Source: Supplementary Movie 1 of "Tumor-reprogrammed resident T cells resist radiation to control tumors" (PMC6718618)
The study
The authors implant Panc02SIYCerulean pancreatic cancer cells in dorsal skinfold window chambers on T cell reporter (Lck-EYFP) mice, image the tumours live in anaesthetised animals, and test what local irradiation does to T cells inside them. Mice first received 8 Gy to the whole body with the tumour shielded, then DsRed+ Rag-/- bone marrow, then activated EGFP+ 2C T cells specific for the SIY tumour antigen.

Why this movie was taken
It belongs to the T cell motility analysis. Yellow is EYFP, marking T cells already in the tumour; green is EGFP, marking transferred T cells that entered later. Single view, confocal z-stacks (21 to 35 µm deep in this analysis). The printed clock runs 0:00 to 20:00 (read as min:s), 35 frames, about 35 s apart. The scale bar has no printed length. The caption does not give the dose (20 Gy once, 1.8 Gy x 5 or none) or the day relative to irradiation, so these are unsure.

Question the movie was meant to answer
Do the yellow and green T cells move within the tumour, and how does their movement compare?

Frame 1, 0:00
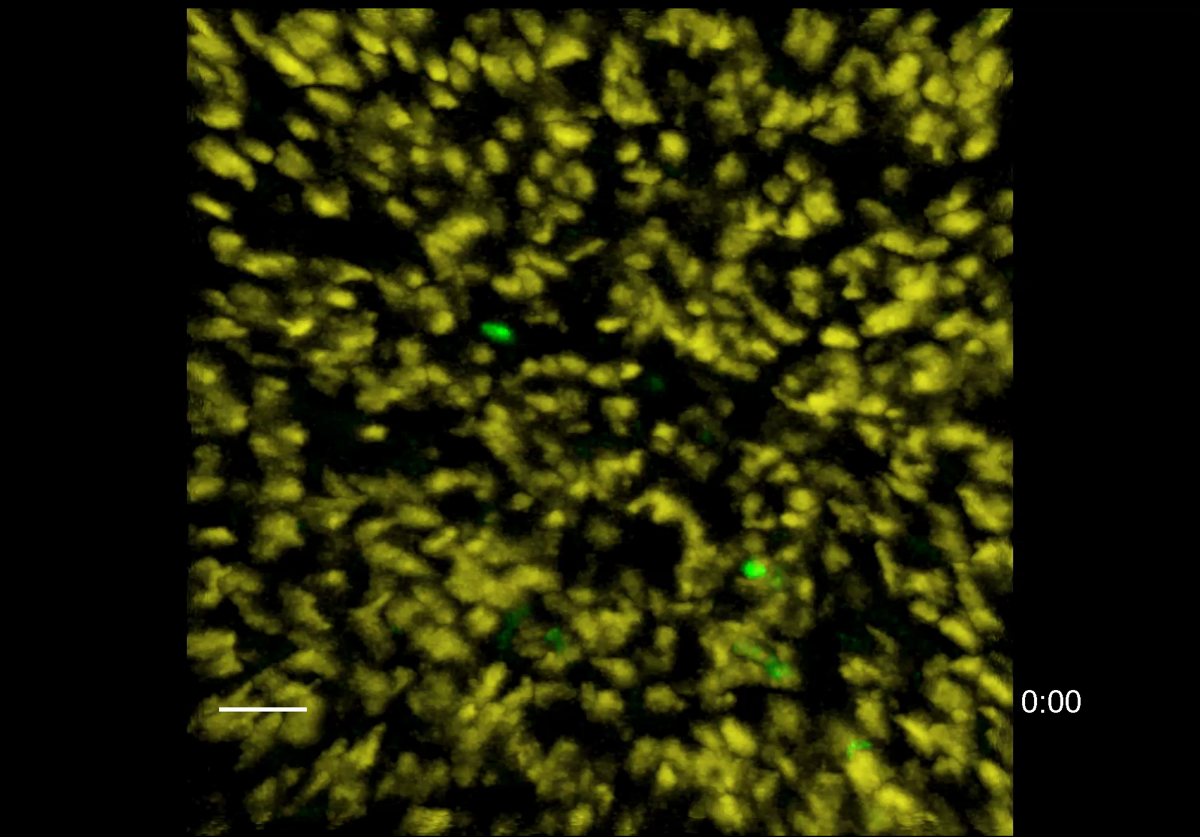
The tumour holds two T cell populations with different histories. T cells already in the shielded tumour carry EYFP. The 8 Gy body dose should have depleted most T cells elsewhere, so the transferred EGFP+ 2C cells mark later arrivals from the blood. 2C cells recognise SIY peptide on MHC class I. T cells generally crawl by pushing actin forward at the leading edge and contracting the rear with myosin, then slow or stop when their receptors engage antigen. Chemokines, matrix and crowding also set their speed. The movie asks whether established cells still patrol and whether newcomers move differently in the same tissue.

At the start, EYFP+ cells crowd nearly the whole field, though the projected depth makes them look more packed than they are. The dark gaps probably hold cancer cells, stroma and vessels, none of which is displayed. Many EYFP+ cells are elongated and others rounded; elongation could mean crawling polarity or squeezing between neighbours, but cells toward the margins are stretched outward from the centre, probably by the optics. EGFP+ cells are rare: two bright, compact ones lie among the residents, with a few dimmer signals that may be deeper cells, weak expressers or debris. Newcomers have therefore reached the infiltrate, but a single time point cannot show who is moving.

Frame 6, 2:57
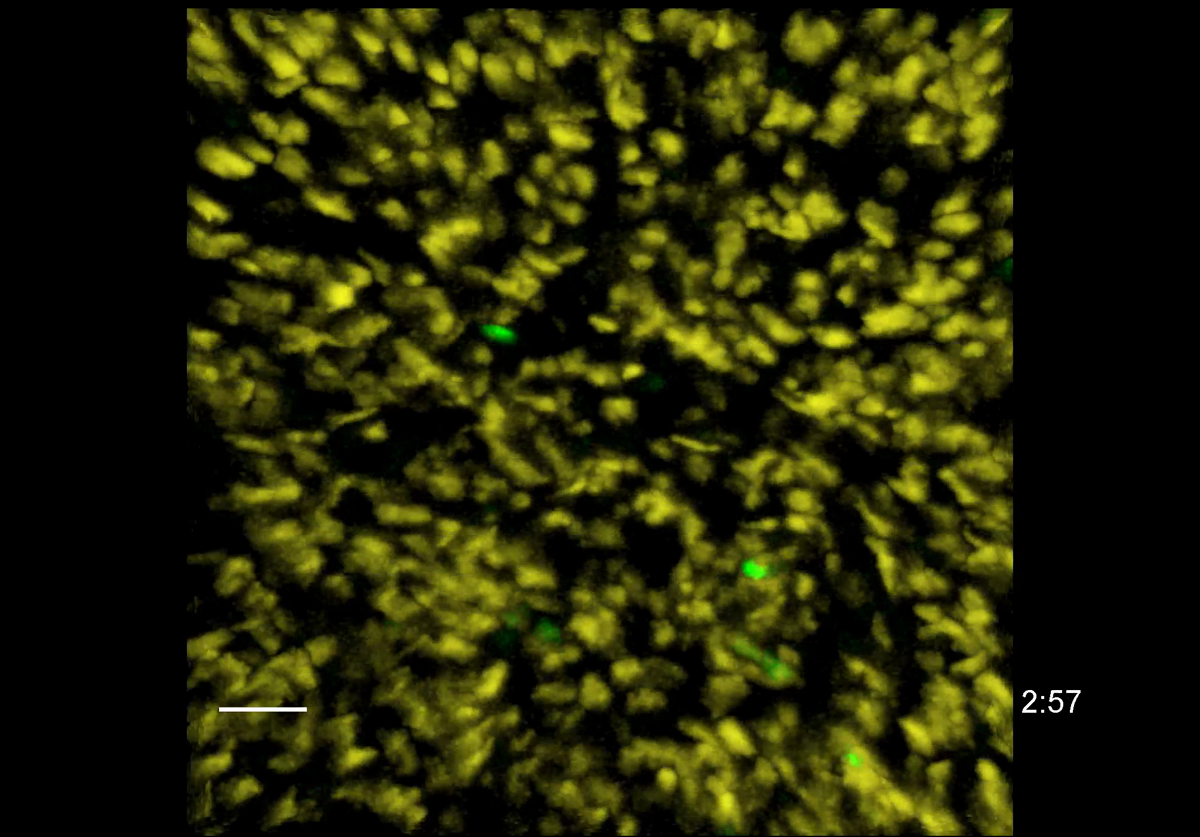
Resident T cells are actively crawling, but not everywhere. In the lower half, EYFP+ cells change shape and trade places with their neighbours within three minutes. Others have pushed into the dark space below the centre, narrowing it, and slender EYFP+ cells have appeared in two gaps, having crawled in or risen from another depth. At the upper left, a bright resident stretches toward a small oval neighbour from 0:35 and by 2:57 overlaps it, so the two look like one compact body. Many other upper cells keep nearly the same positions, as do the two bright EGFP+ cells, so whole-tissue drift cannot explain the rearrangement. Established cells therefore still have working motility machinery; local chemokine, matrix or antigen differences probably decide which ones use it.

The two bright newcomers have barely moved. One stays elongated, so in this tissue an elongated shape does not prove crawling. They may be held by SIY-bearing targets, trapped by matrix or unhealthy; the movie shows no calcium signal or target to decide. A smaller EGFP+ signal near the lower edge shifts slightly and changes outline, hinting that newcomers are not uniformly immobile.

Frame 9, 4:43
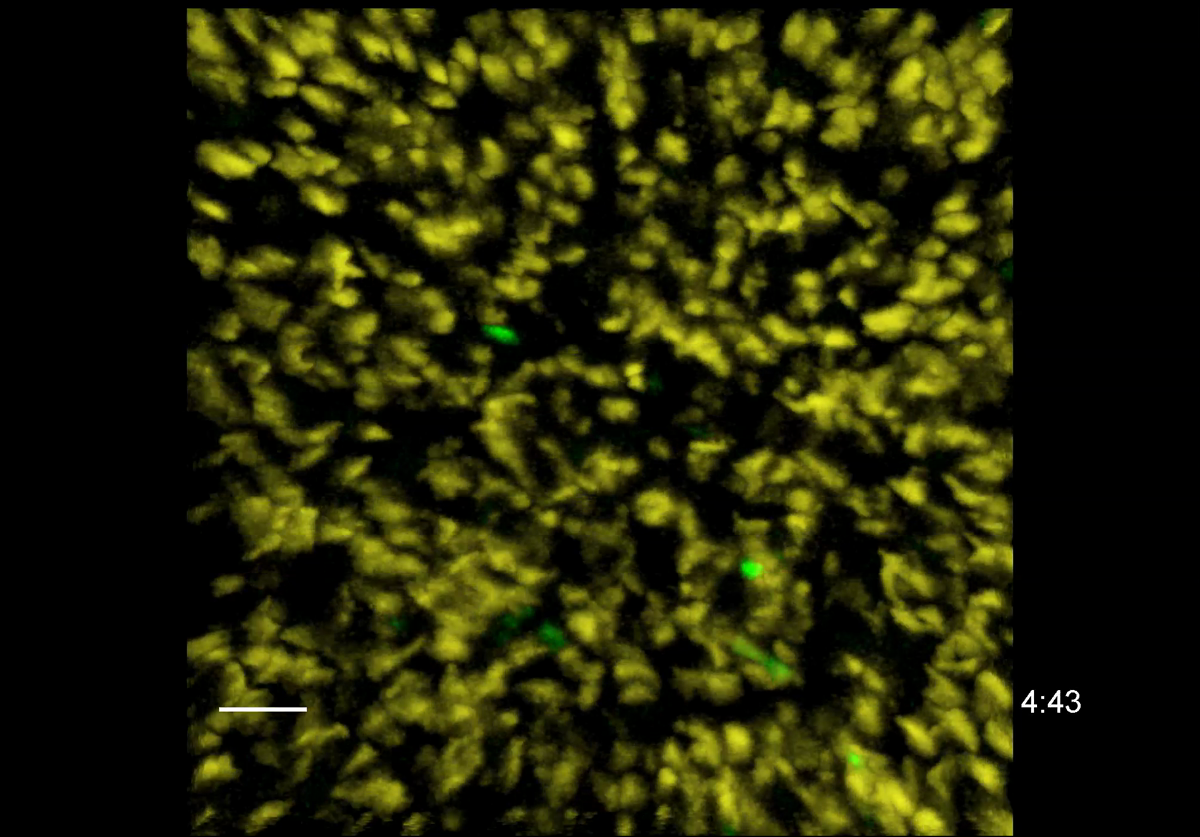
Resident T cells keep remodelling their bodies and swapping places, mostly in the left and lower tumour. The clearest case is the bright EYFP+ cell at the upper left. It moves off the far side of the small oval resident it had overlapped, extending a branched front, while the oval cell stays where it was at 0:00. The bright cell has now crawled nearly one scale-bar length since the start. The branching is probably actin-driven probing of more than one path, although an overlapping neighbour could supply one arm. Below it, residents close one small gap while another opens and widens nearby, so this is local exchange rather than steady filling of empty tissue. Some of these changes may be cells passing between depths or local tissue flexing, but many upper residents hold their places.

The bright newcomers still hardly move. The lower one rounds up slightly as a faint extension on one side is lost, withdrawn or covered by a resident, so it can change shape without travelling. A dimmer elongated EGFP+ cell below it also stays put. The small signal near the lower edge is now stationary, weakening the earlier hint that it was moving. So far the established cells are the more motile, but very few newcomers are being compared.

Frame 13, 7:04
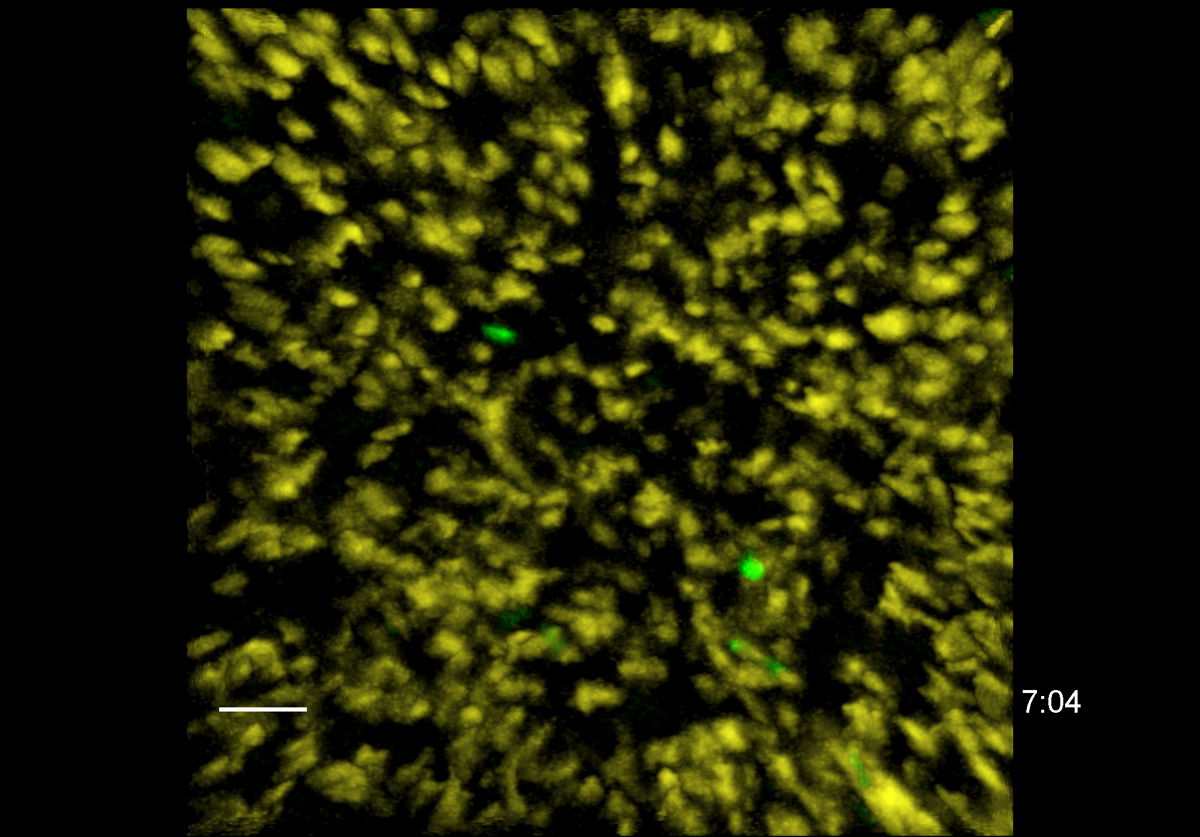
Resident T cells keep rearranging, fastest in the lower left. There, a compact cluster of EYFP+ cells breaks up within about a minute, its members stretching and parting, while the large gap beside it stays open. The cells are probably pulling past one another along local paths. Cells along the lower edge and lower right lengthen together, however, so tissue shifting or flexing may add to the apparent movement there. Motility is not confined to the lower tumour: some upper-right residents also regroup, while many upper-left neighbours hold position.

The bright upper-left cell has parted from the stationary oval by 5:18 and crawls on, about a third of a scale-bar length since 4:43, and is now hooked.

Both bright EGFP+ newcomers remain in place; the lower one looks slightly larger and rounder. The lower-edge newcomer draws out into a narrow streak, although residents beside it may shape what is visible. EYFP signal now overlaps a dim newcomer at lower left, suggesting that a resident passed across it, at the same or another depth. The dim elongated newcomer now appears as two spots, but overlap could hide its middle, so division cannot be inferred.

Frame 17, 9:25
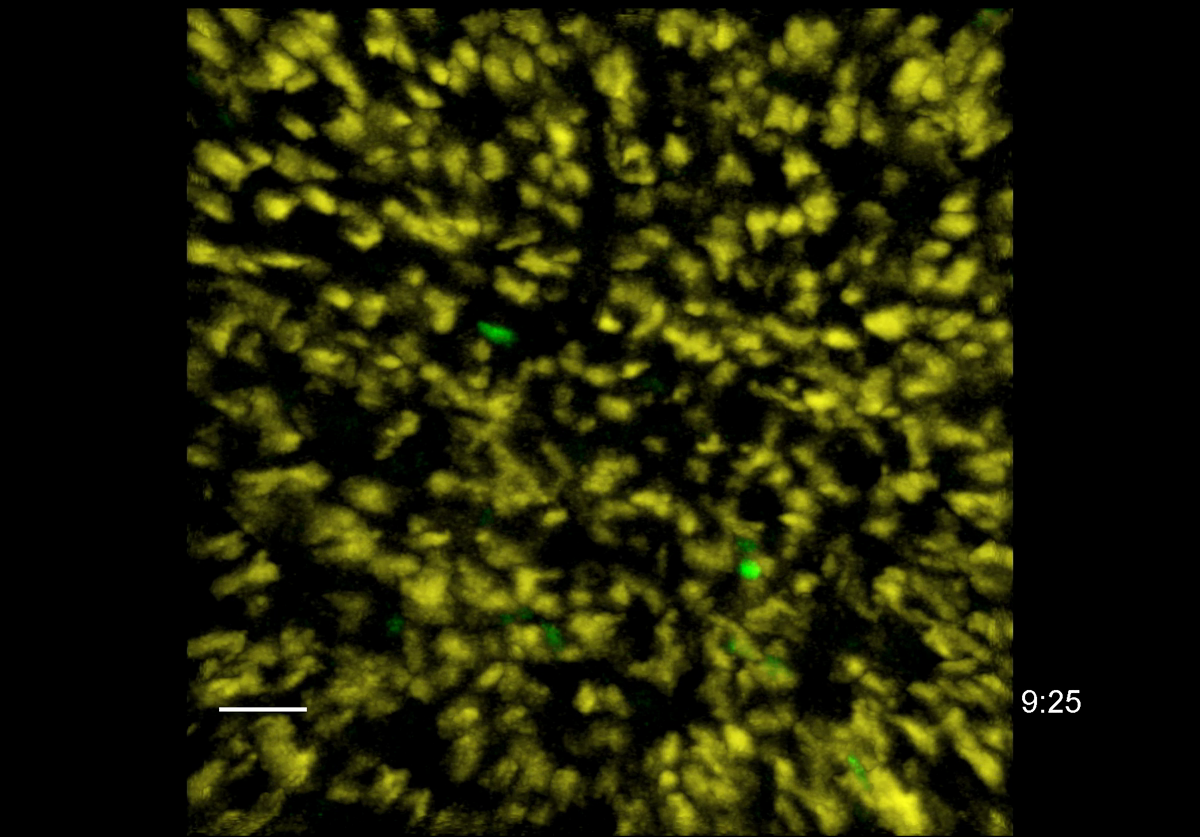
Resident T cells keep remodelling and passing one another, in the upper left as well as the lower tumour. The hooked EYFP+ shape at the upper left splits from 7:39: its bright part becomes a compact body, while its dimmer arm separates, narrows into a slender body and slides away in the other direction. The hook was therefore probably two overlapping residents now going separate ways. In the lower-left gap, two separate EYFP+ bodies approach and join end to end as one curved shape, then shorten. They may be two cells making contact, or one cell whose waist was out of view.

This traffic explains much of the flicker among dim newcomers. EYFP signal clears from one lower-left EGFP+ cell, leaving it distinct in the same place, while its neighbour becomes partly covered. A third EGFP+ spot grows clearer to their left without travelling. Both bright newcomers stay put; the lower one shrinks again, so its enlargement was not lasting swelling. A dim EGFP+ spot emerges beside it just as EYFP signal clears from that place and persists, so it is probably an uncovered cell rather than a new protrusion; division cannot be inferred.

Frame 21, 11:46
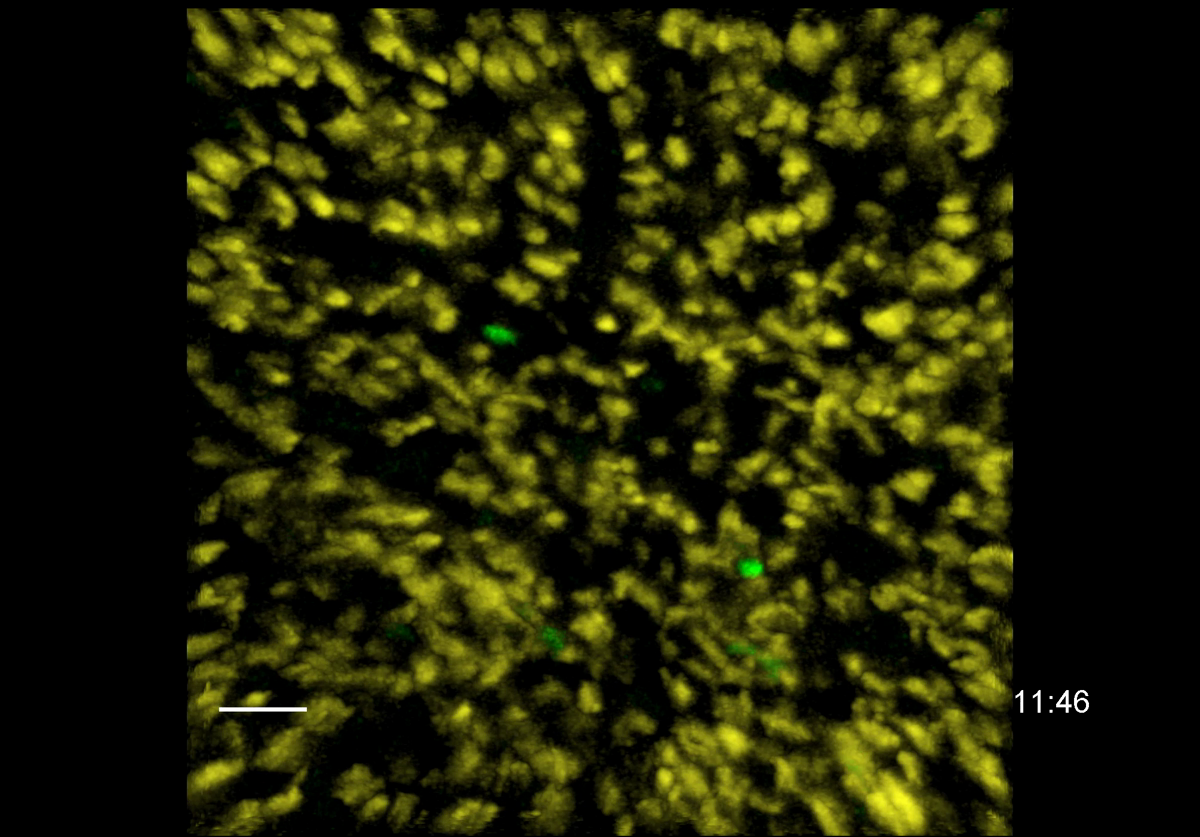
Residents of the lower-left tumour briefly line up side by side. Compact EYFP+ bodies there give way, mainly from 10:36 onward, to slender ones lying along a shared diagonal, clearest at 11:11, and some spread into the gap around the leftmost dim newcomer while the gap below stays open. The group does not advance along that diagonal, so the cells are turning or stretching in place rather than streaming. Collagen orientation guides T cells in human ovarian and lung tumours (PMC4600956), but alignment did not steer them in collagen gels in a pancreatic cancer study (PMC8344977); crowding or local shear is also possible here, though nearby newcomers are not carried along. A lone EYFP+ cell in a gap above pivots and lengthens in place. At the upper left, the slender row breaks into a broader cluster and a dark lane opens beside it.

Both bright EGFP+ newcomers still do not travel. The dim spot beside the lower one is lost as EYFP signal moves over it, which favours a separate, covered cell. The lower-edge newcomer also fades behind residents. The paired dim newcomers change most: at 10:36 the left signal leaves its place, though no resident covers it, and joins its partner in one short body, then parts again by 11:46. One newcomer has probably moved or contracted and re-extended, although a change of depth is possible.

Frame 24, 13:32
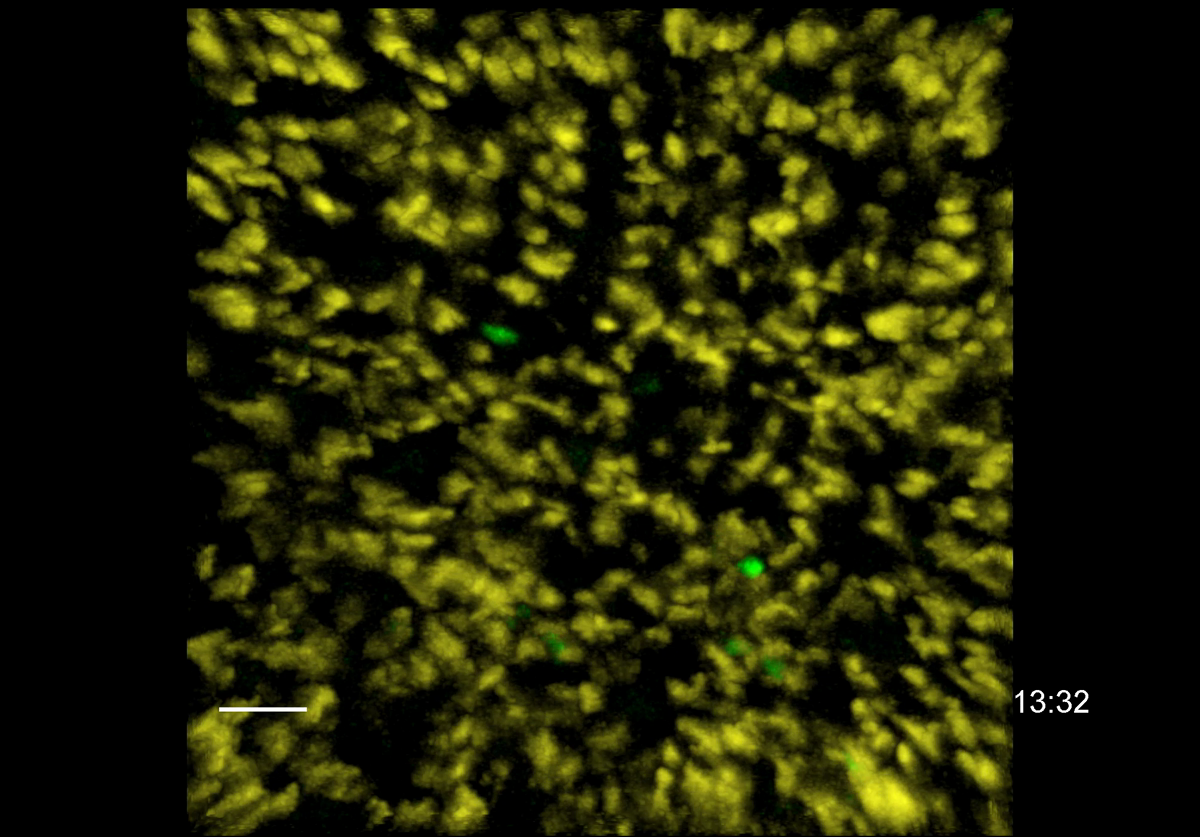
The side-by-side order in the lower-left tumour is breaking up, so that alignment lasted only a minute or two. Its EYFP+ cells become shorter and separate, while the lower strand pulls away from the gap below and lets it extend upward. These residents are probably choosing new directions individually, although a fixed fibre could still guide some. Beside the gap above, one resident condenses by 12:21, then extends an arm toward the lone cell, perhaps probing the opening. At the upper left, residents also clump and separate.

The bright EGFP+ newcomers hold position while this traffic continues. An EYFP+ body arrives beside the leftmost dim newcomer by 12:57 and overlies it by 13:32. A faint EGFP+ spot grows clearer next to the other lower-left newcomer as EYFP signal thins there, and the lower-edge one reappears, probably through uncovering rather than arrival. The paired dim spots, joined at 11:11, now stay distinct, which fits two neighbouring cells that touched better than one cell, without proving it.

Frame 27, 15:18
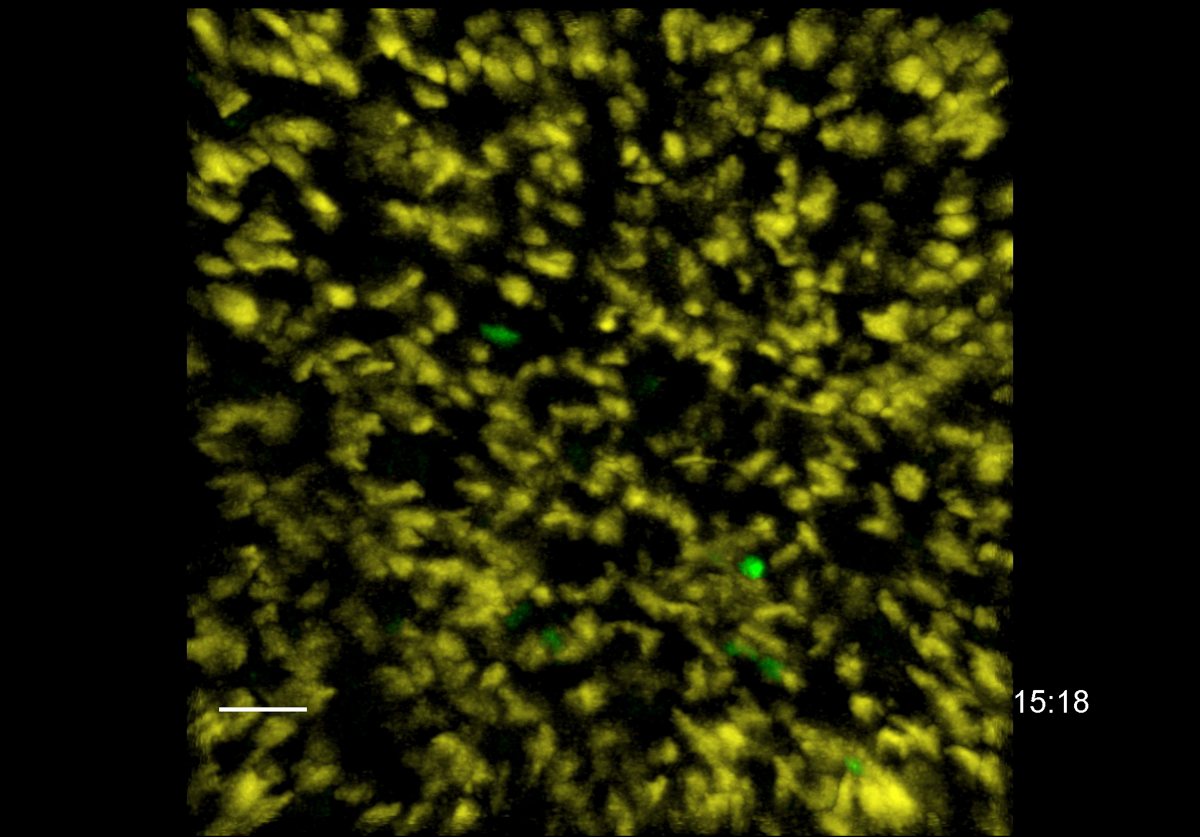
Residents of the lower-left tumour keep redistributing around openings rather than steadily filling them. The EYFP+ cells beside the upper gap bend and regroup, and by 14:43 they stand along its left edge while its middle stays open. They may be crawling along a boundary, perhaps matrix or cancer cells, though no such structure is labelled. The dense strand below loosens and a small hole opens within it. To the right, an isolated resident goes from oblong to rounded without leaving its place, probably withdrawing its polarity during a pause or turning toward another depth.

The resident covering the leftmost dim newcomer withdraws, and the EGFP+ cell is still where it was. Its neighbour to the right becomes clearer and longer, but uncovering could explain this without crawling. The two bright newcomers still hold position. The elongated one is about a quarter dimmer than at 0:00 although no resident overlies it, so it may be sinking from the imaged depth or losing EGFP. A faint EGFP+ signal shows beside the lower one from 14:07, where residents have thinned, so it too may be uncovered. The paired dim spots now nearly connect, so one partly covered cell and two touching cells both remain possible.

